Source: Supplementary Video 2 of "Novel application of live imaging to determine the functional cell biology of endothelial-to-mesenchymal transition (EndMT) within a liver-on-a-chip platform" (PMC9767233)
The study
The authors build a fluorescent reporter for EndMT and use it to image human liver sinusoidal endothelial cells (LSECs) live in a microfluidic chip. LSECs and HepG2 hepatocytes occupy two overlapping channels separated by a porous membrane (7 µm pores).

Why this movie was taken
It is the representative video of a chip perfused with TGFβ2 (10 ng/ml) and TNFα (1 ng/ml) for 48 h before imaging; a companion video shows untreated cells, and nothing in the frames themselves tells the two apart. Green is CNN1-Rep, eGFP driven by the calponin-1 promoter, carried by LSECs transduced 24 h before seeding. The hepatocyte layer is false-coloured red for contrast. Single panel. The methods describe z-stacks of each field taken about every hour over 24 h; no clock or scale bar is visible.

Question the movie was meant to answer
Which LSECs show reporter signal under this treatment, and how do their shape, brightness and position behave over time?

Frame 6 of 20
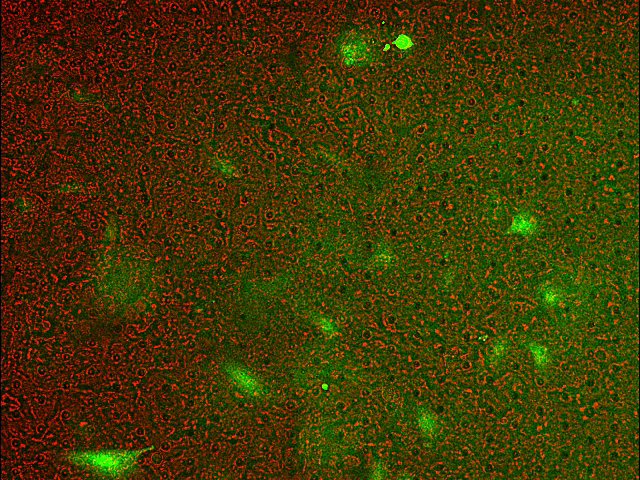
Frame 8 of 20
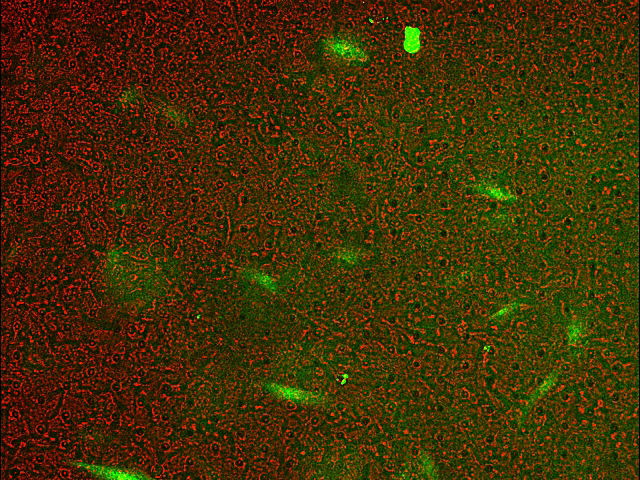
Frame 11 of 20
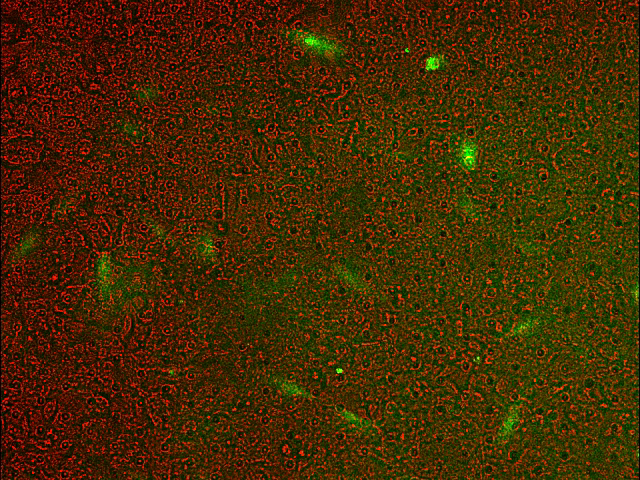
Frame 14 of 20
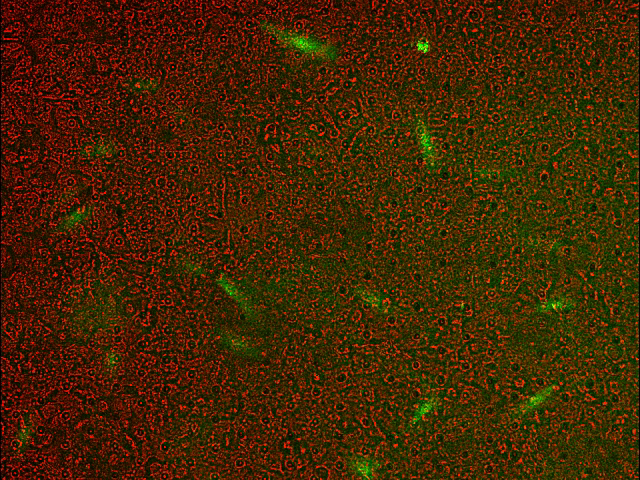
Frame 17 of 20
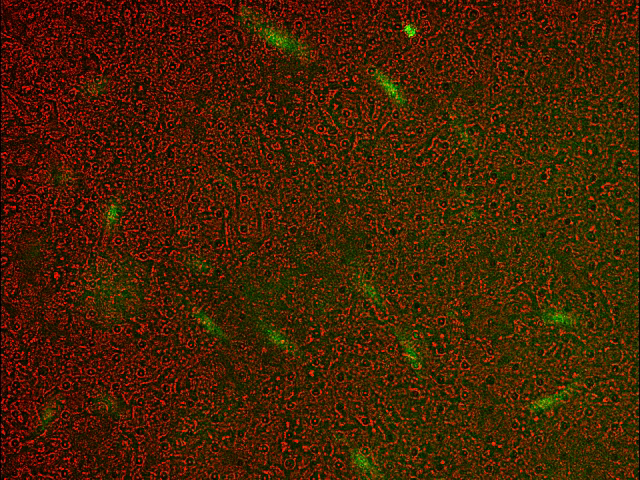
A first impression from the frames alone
A dead-cell remnant goes out and comes back, perhaps tracing a moving unseen layer. Seen: the remnant moves down-right from about frame 6 to 11, then reverses and drifts up-left to the end, finishing near where it rounded up. A shed speck beside it appears to make the same outward trip through frames 8-12 while keeping a similar distance. The notes describe only the return. The membrane pores stay in place. Inference: a dead body that reverses is unlikely to be carried by steady one-way flow. It may sit on, or inside, silent LSECs that reverse direction, making it a passive tracer of the invisible layer. Reversing flow or residual life in the cell could also explain it.

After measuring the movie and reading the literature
Dying cell drifts out, then its remnant returns
One bright liver vessel cell rounded up, drifted outward while still changing shape, shrank to a small remnant and then drifted back, but the two neighbouring cells that could be followed did not reverse with it, so one path cannot be read as tracing a hidden moving layer.

What cannot be tested comes first: the supposed moving layer is unlabelled, there is no death dye or bead, and images are about an hour apart. The cause of the reversal is untested.

The path itself is real for one body in one movie. An LSEC spread in frames 1-4 is round by frame 5. Pores move only about 2 px over the film. The body goes 35 px down-right in frames 6-11 and 47 px up-left in frames 12-20, with the two directions 175 degrees apart, ending 14 px from where it rounded. If the 29-px pore pitch is 40 µm, its speed of about 10 µm per frame is within the LSEC range in Fig. 4D.

Two supporting parts fail. The speck keeps its distance only in frames 8-10 (about 45 px), then closes to 24 px, and continues right as the body turns back. Three of its five steps do broadly match the body, so some shared outward motion is possible. And the body is not inert on the way out: it enlarges, becomes dumbbell-shaped, then knobbed, and loses about two thirds of its signal between frames 9 and 11. I infer a dying but still changing cell.

Neighbours give limited evidence. Two LSECs checked by eye moved against the body on the way out and with it on the way back, 2 of 2 each time; neither reversed. A third, dim track is unreliable, and a fourth proved to be the tail of the first. The whole field does not agree: outward, 3 of 11 tracks with and 3 against; returning, 8 of 17 with and 5 against. So carriage with neighbours on the return is possible but local.

Turns are not rare in automatic tracks, 5 of 8 others here and 1 of 3 untreated, though mostly unchecked, and neither checked neighbour turned. One untreated speck turns back in x. Two debris specks here also turn near frames 9-10, along different axes, which argues against simple flow but leaves a shared trigger open. In one further event a speck pair is drawn from 15 to 55 px apart with a strand between.

The paper does not report or plot this. The nearest known case is zebrafish epithelium pushing apoptotic cells; endothelial engulfment and persistent-random-walk migration are also known. What remains new is one possible LSEC instance with no visible mover. A reversing layer is disfavoured, not excluded.

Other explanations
1) Held or engulfed by one silent cell that makes an ordinary turn (about 30%). For: small dimming textured body after frame 11; endothelium can engulf apoptotic cells; 5 of 8 other long automatic tracks turn by at least 120 degrees, and 1 of 3 in the control. Against: no host seen; those links are mostly unchecked and include debris; the two hand-checked neighbours (52 and 21 degrees) do not reverse.
2) First reader's: an unseen layer reverses and the body traces it (about 15%). For: debris stays near the pore plane, cell-like speed, speck partly co-moves in frames 9-11. Against: 2 of 2 checked neighbours did not reverse; the speck diverged at the turn; the body was not inert. Not excluded, because unlabelled cells right beneath it cannot be seen.
3) Fluid flow or back-flow (about 5%). For: 30 µL/h flow in culture; flow state while imaging is not stated. Against: free debris should not linger 15 frames; 2 other debris specks move along different axes.
4) A different object from frame 10-11 on (about 7%): hourly sampling allows it, the continuous path argues against.
5) Division at frame 8 (about 3%): one clear division occurs nearby at frame 10, but no two spread daughters follow here.
6) Stage drift: excluded.

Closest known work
Nearest: PMC13522565 (opened at passages). Zebrafish embryo epithelial cells push apoptotic targets with 'epithelial arms', moving and dispersing them without target motility. Same: corpses moved by neighbours. Differs: in vivo epithelium, both partners imaged; here the mover is unseen. Left as new: only one possible instance in LSECs on a chip, with an out-and-back path.
PMC5712531 (opened at passages): review; endothelial cells can engulf apoptotic cells, liver endothelium listed. No tracking of cargo in the passages read.
PMC8745078 (opened at passages): endothelial migration as a biased persistent random walk; supports turns being ordinary. Live cells, wound assay.
PMC13163024 (abstract opening only): LSEC-like SK-HEP1 cells take up damaged red cells.
PMC9767233: source, opened; does not describe it.

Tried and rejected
Drift correction: does not remove the excursion. Residual brightfield correlation, to see an unlabelled layer move: shifts of at most 1 px, but no positive control, so uninformative. Common-mode debris motion: specks A and B both turn near frames 9-10, which is close to the body's turn and counts somewhat for a shared cause, but along different axes. Whole-field co-motion: none. Track 23 dropped as a duplicate of cell 5, track 13 set aside as poorly linked. Remnants in the FFA movie: overlays prevented it. A tracking script crashed and was redone.

